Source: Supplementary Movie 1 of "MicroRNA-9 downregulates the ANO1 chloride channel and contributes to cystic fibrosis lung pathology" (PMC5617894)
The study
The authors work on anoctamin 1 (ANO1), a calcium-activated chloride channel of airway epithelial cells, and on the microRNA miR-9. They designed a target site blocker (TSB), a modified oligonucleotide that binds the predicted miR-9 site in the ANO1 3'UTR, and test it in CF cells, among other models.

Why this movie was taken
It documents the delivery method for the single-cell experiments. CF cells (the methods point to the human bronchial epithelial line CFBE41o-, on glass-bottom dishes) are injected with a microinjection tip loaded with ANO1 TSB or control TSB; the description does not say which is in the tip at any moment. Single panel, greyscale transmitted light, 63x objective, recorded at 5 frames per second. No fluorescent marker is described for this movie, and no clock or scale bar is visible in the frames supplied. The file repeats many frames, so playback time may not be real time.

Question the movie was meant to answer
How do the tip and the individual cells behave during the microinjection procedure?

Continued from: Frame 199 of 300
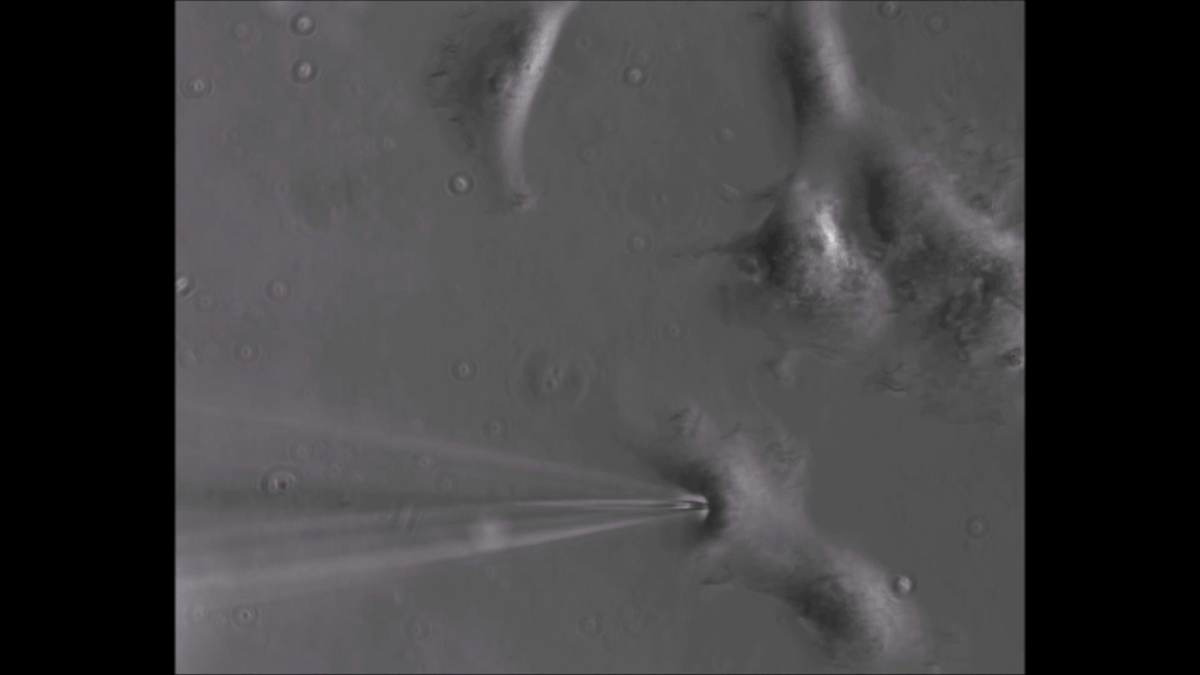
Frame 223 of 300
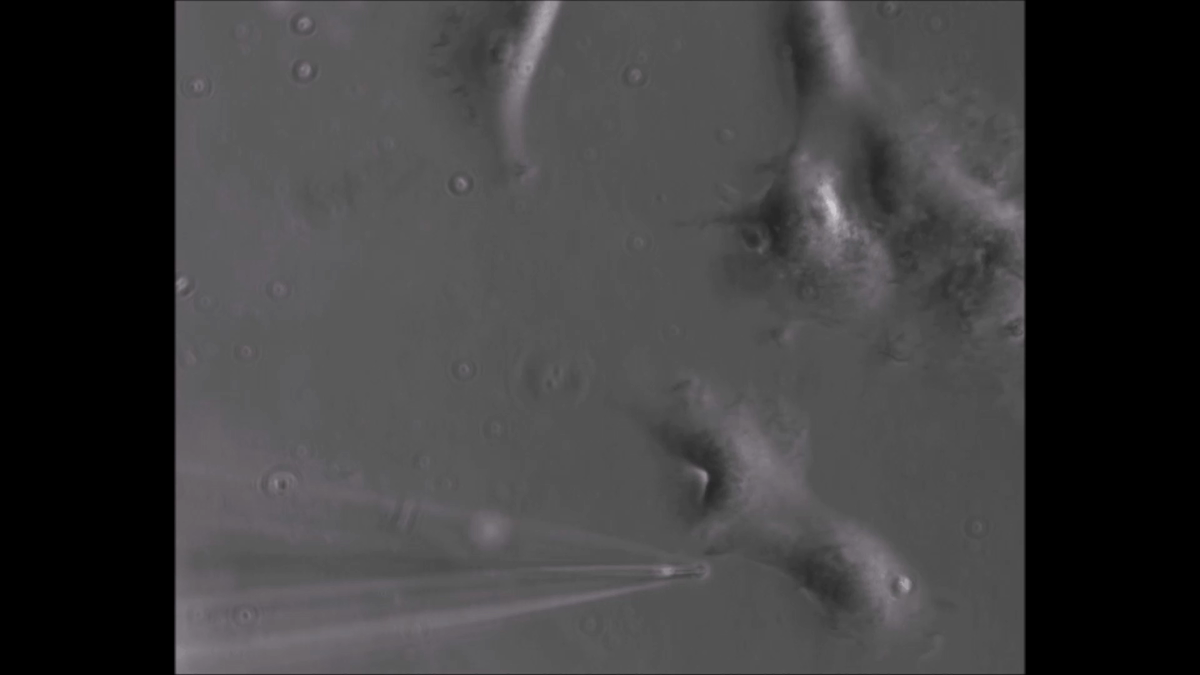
The second epithelial cell has been released but keeps a local scar at the contact site, so its recovery looks less complete than the first target's. It stays indented briefly, then the pipette withdraws quickly and clears the margin, leaving a sharp, bright-edged notch with a dark wall behind it. The first target's fold softened soon after release, whereas this one persists as the glass moves away. The cortex may have yielded plastically or its actin rearranged, or membrane may be folded around a wound site; a small bleb is possible, but the feature does not grow.

No tether to the glass, spreading leak or general swelling is visible, and the link to the second thick region holds. Any puncture was probably small, but too little time has passed to say that it has resealed, and delivery remains unproven.

The tip slides toward that link without a new dent. All the cells then shift together while the glass stays still, another stage move. Meanwhile the first target is changing without being touched: the round feature beside its tapered edge enlarges and gains a dark centre within a bright rim. Its relief runs the same way as that of the raised cell bodies, which fits a bleb, with membrane lifting off a cortex weakened by the push. A swelling vesicle is the main alternative. The cell body keeps its texture and place.

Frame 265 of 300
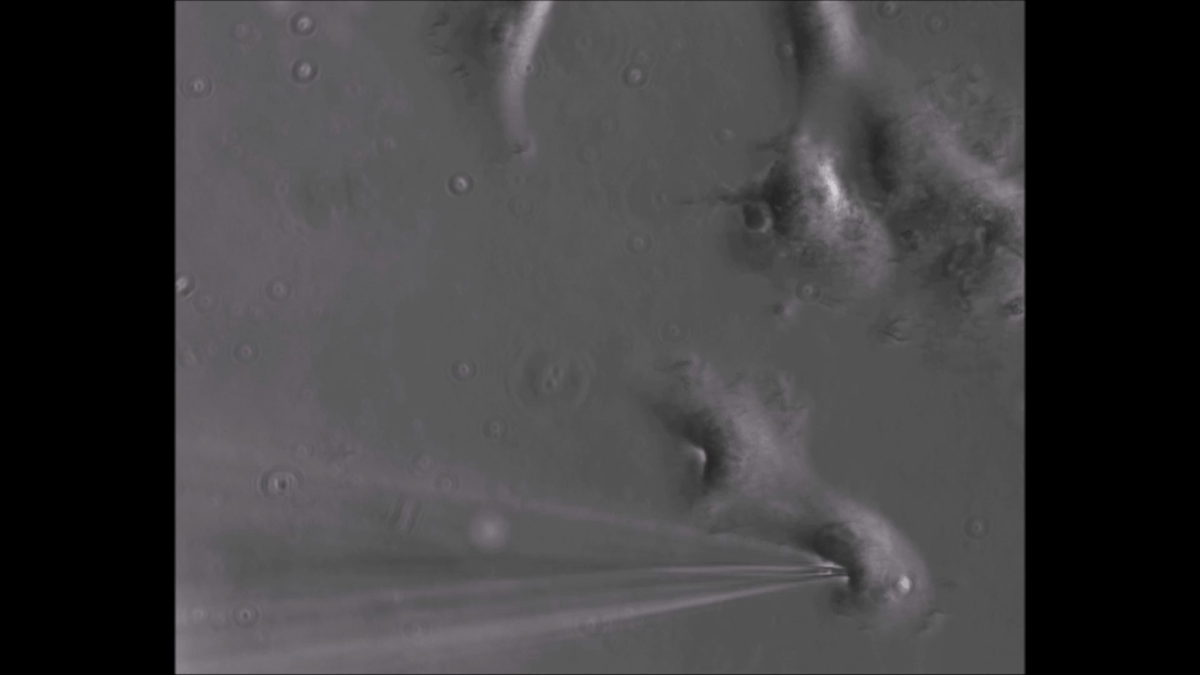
The thick region joined to the second target is now under load itself, and its near wall folds in around the pipette. After the stage move finishes, the tip slides to this region, sharpens at its border and lingers with little deformation. A late forward push then bends the border into a deep, dark-walled hollow. As before, the dent appears with the push, so passive compression is likelier than contraction. The region's far side moves only slightly and the earlier injection site hardly at all, so adhesions probably confine the strain. This may be a separate neighbouring cell treated as a third target, but no boundary is clear. Entry remains unproven.

The second target's notch persists without enlarging, which suits a slowly relaxing fold but also a bleb that has stopped growing. The first target's round feature keeps enlarging, its dark core nearly doubling in height over this interval. The granular neighbour keeps the same sharpness, so refocusing does not explain it, and a growing bleb at the injury site is the likeliest reading. In other cells, blebs expand faster than they retract (PMC7817837), and injection at high pressure can raise them (PMC10034491). The thicker part of the outward wisp also creeps toward the cell, so the cell may be drawing it in. The bright sphere by the newly loaded region did not follow the stage move, so it is not a cell bleb.

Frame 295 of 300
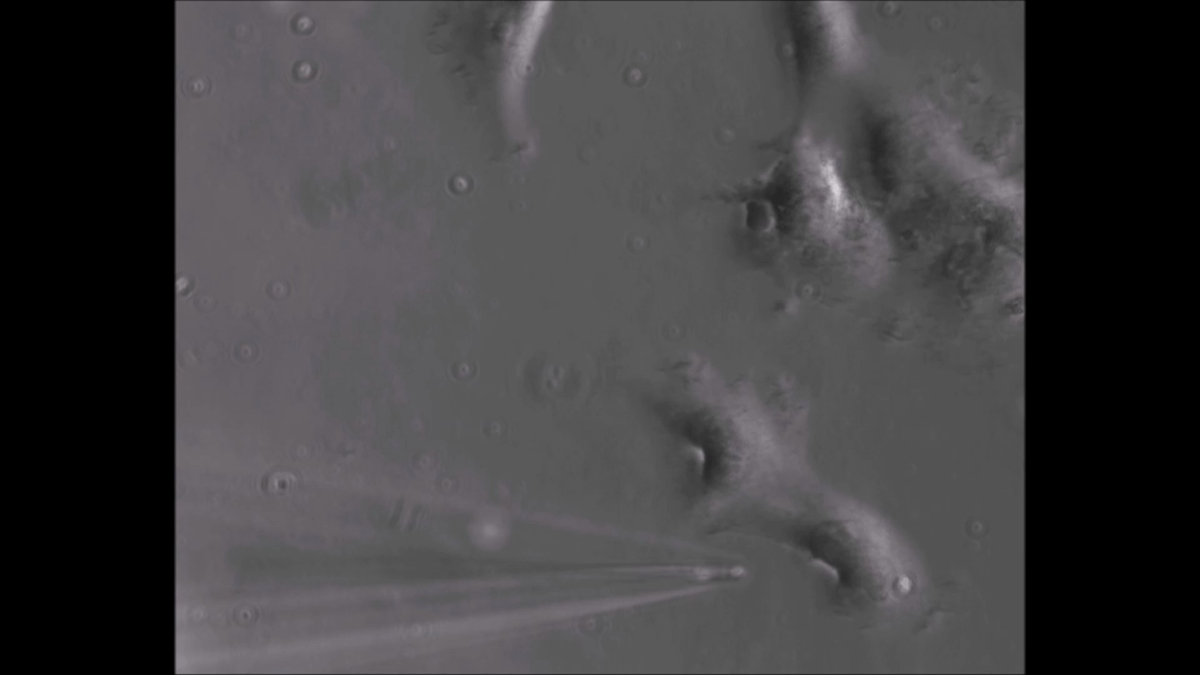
The third site springs back only partly once the load comes off, much as the second did. The pipette withdraws fast, lifts slightly out of focus, then stays still. The deep hollow shallows and a small, bright-edged lip remains at the contact point, changing little afterwards. Quick partial recoil fits a viscoelastic cortex. The lip could be folded membrane or a small bleb where membrane has come off its actin cortex.

The thin margin along the link is continuous, and no tether, leak, general swelling or detachment appears. The first target, in contrast, is still responding. Its round feature grows further, with bright rims now on both sides of a dark core, so a bleb there is still expanding. The neighbouring process becomes rougher and its wisp shortens toward the cell, while the granular neighbour and the bowed cell keep their sharpness. A local cortical response to injury, with membrane being drawn in, is the simplest reading, although compression may hide the faintest end of the wisp.

All three sites therefore keep their cell bodies attached in the short term, each with a local mark. The third has been watched for only about a second, so resealing cannot be judged. Without a tracer, oligonucleotide entry remains unproven, and any relief of miR-9 repression or gain in ANO1 lies beyond this movie.

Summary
In these CF bronchial epithelial cells, the TSB is meant to shield ANO1 mRNA from miR-9. It must first cross the plasma membrane and its actin cortex, and the movie shows only this mechanical step. The file holds 50 images, each repeated six times, so at the stated 5 images per second it covers about 10 s; times below assume that rate.

The first cell is unloaded until the tip comes into focus at its margin (frame 85, about 2.8 s). Its edge is pushed in at frames 97–103 (3.2–3.4 s), springs back at 109, is pulled past rest toward the retreating glass at 115 and snaps back at 121 (4.0 s), keeping an outward wisp and a small round feature. Stage moves (frames 133–139) bring up a second cell, which is touched lightly at 181 (6.0 s), pushed deeply at 199 (6.6 s) and released at 211 (7.0 s). A third site, joined to it, is pushed deeply at 259–265 (8.6–8.8 s), released at 271 (9.0 s) and only partly recovers. Dents follow the pushes, fitting passive viscoelastic deformation, while cell bodies stay anchored. From about frame 205 the first cell's round feature grows steadily, probably as a bleb.

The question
The movie answers this partly. It clearly shows a repeated cycle: the tip lines up, sharpens at the cell's level, pushes in, withdraws and moves to another site (frames 85–121, 163–217 and 235–277). Deep pushes last only about 0.4 s each, and the second cell is pushed twice. Each target yields locally, stays attached and keeps a local mark, without collapse or general swelling. The first cell is followed for about 6 s after release and the third for about 1 s, no longer than the 5–7 s that wounds took to close in another cell line (PMC7895973), so neither survival nor resealing can be judged.

Entry is not shown. At frames 97–103 a bright point like the tip's end lies ahead of the bent wall, which favours entry into the first cell, but a tip lying over the cell or wrapped in intact membrane could look the same. Without a tracer, neither TSB delivery nor its effect on ANO1 can be judged; the study's Supplementary Movie 2 adds a red dextran for that purpose.

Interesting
1. The first cell's round feature changes little until about frame 193, then its dark core grows from about frame 205 to 295, more than doubling in height after frame 223, within about 3 s. Untouched cells keep the same sharpness over its later growth, so refocusing is unlikely. It is probably a bleb where membrane left the cortex; a vesicle formed during repair is less likely. Injection alone can make cells bleb (PMC10034491). I am confident that it grows and less sure what it is. Membrane and actin markers in z-stacks, with calcium removed to block repair, would test it.

2. The second and third sites keep bright-edged lips (frame 295), whereas the first cell's edge regained a taper. On the second cell, even the first light touch left a dent (frames 187–193). This could reflect different cortical stiffness, thickness or push depth. The difference is clear but its cause is uncertain, with only three sites. Controlled-force indentation with and without actin inhibitors would help.

3. At frame 115 a strand joins glass and cell, and the cell body is drawn outward by about as much as it had been pushed in; at 121 it snaps back. The wisp left along that line persists, then shortens by frame 295 while the process beside it roughens. It could be a membrane strand pulled out by the glass and drawn back in, or an original lamella that the pipette had hidden. I am confident of the pull and moderately sure of the shortening. Labelling membrane and F-actin before a push would distinguish these.

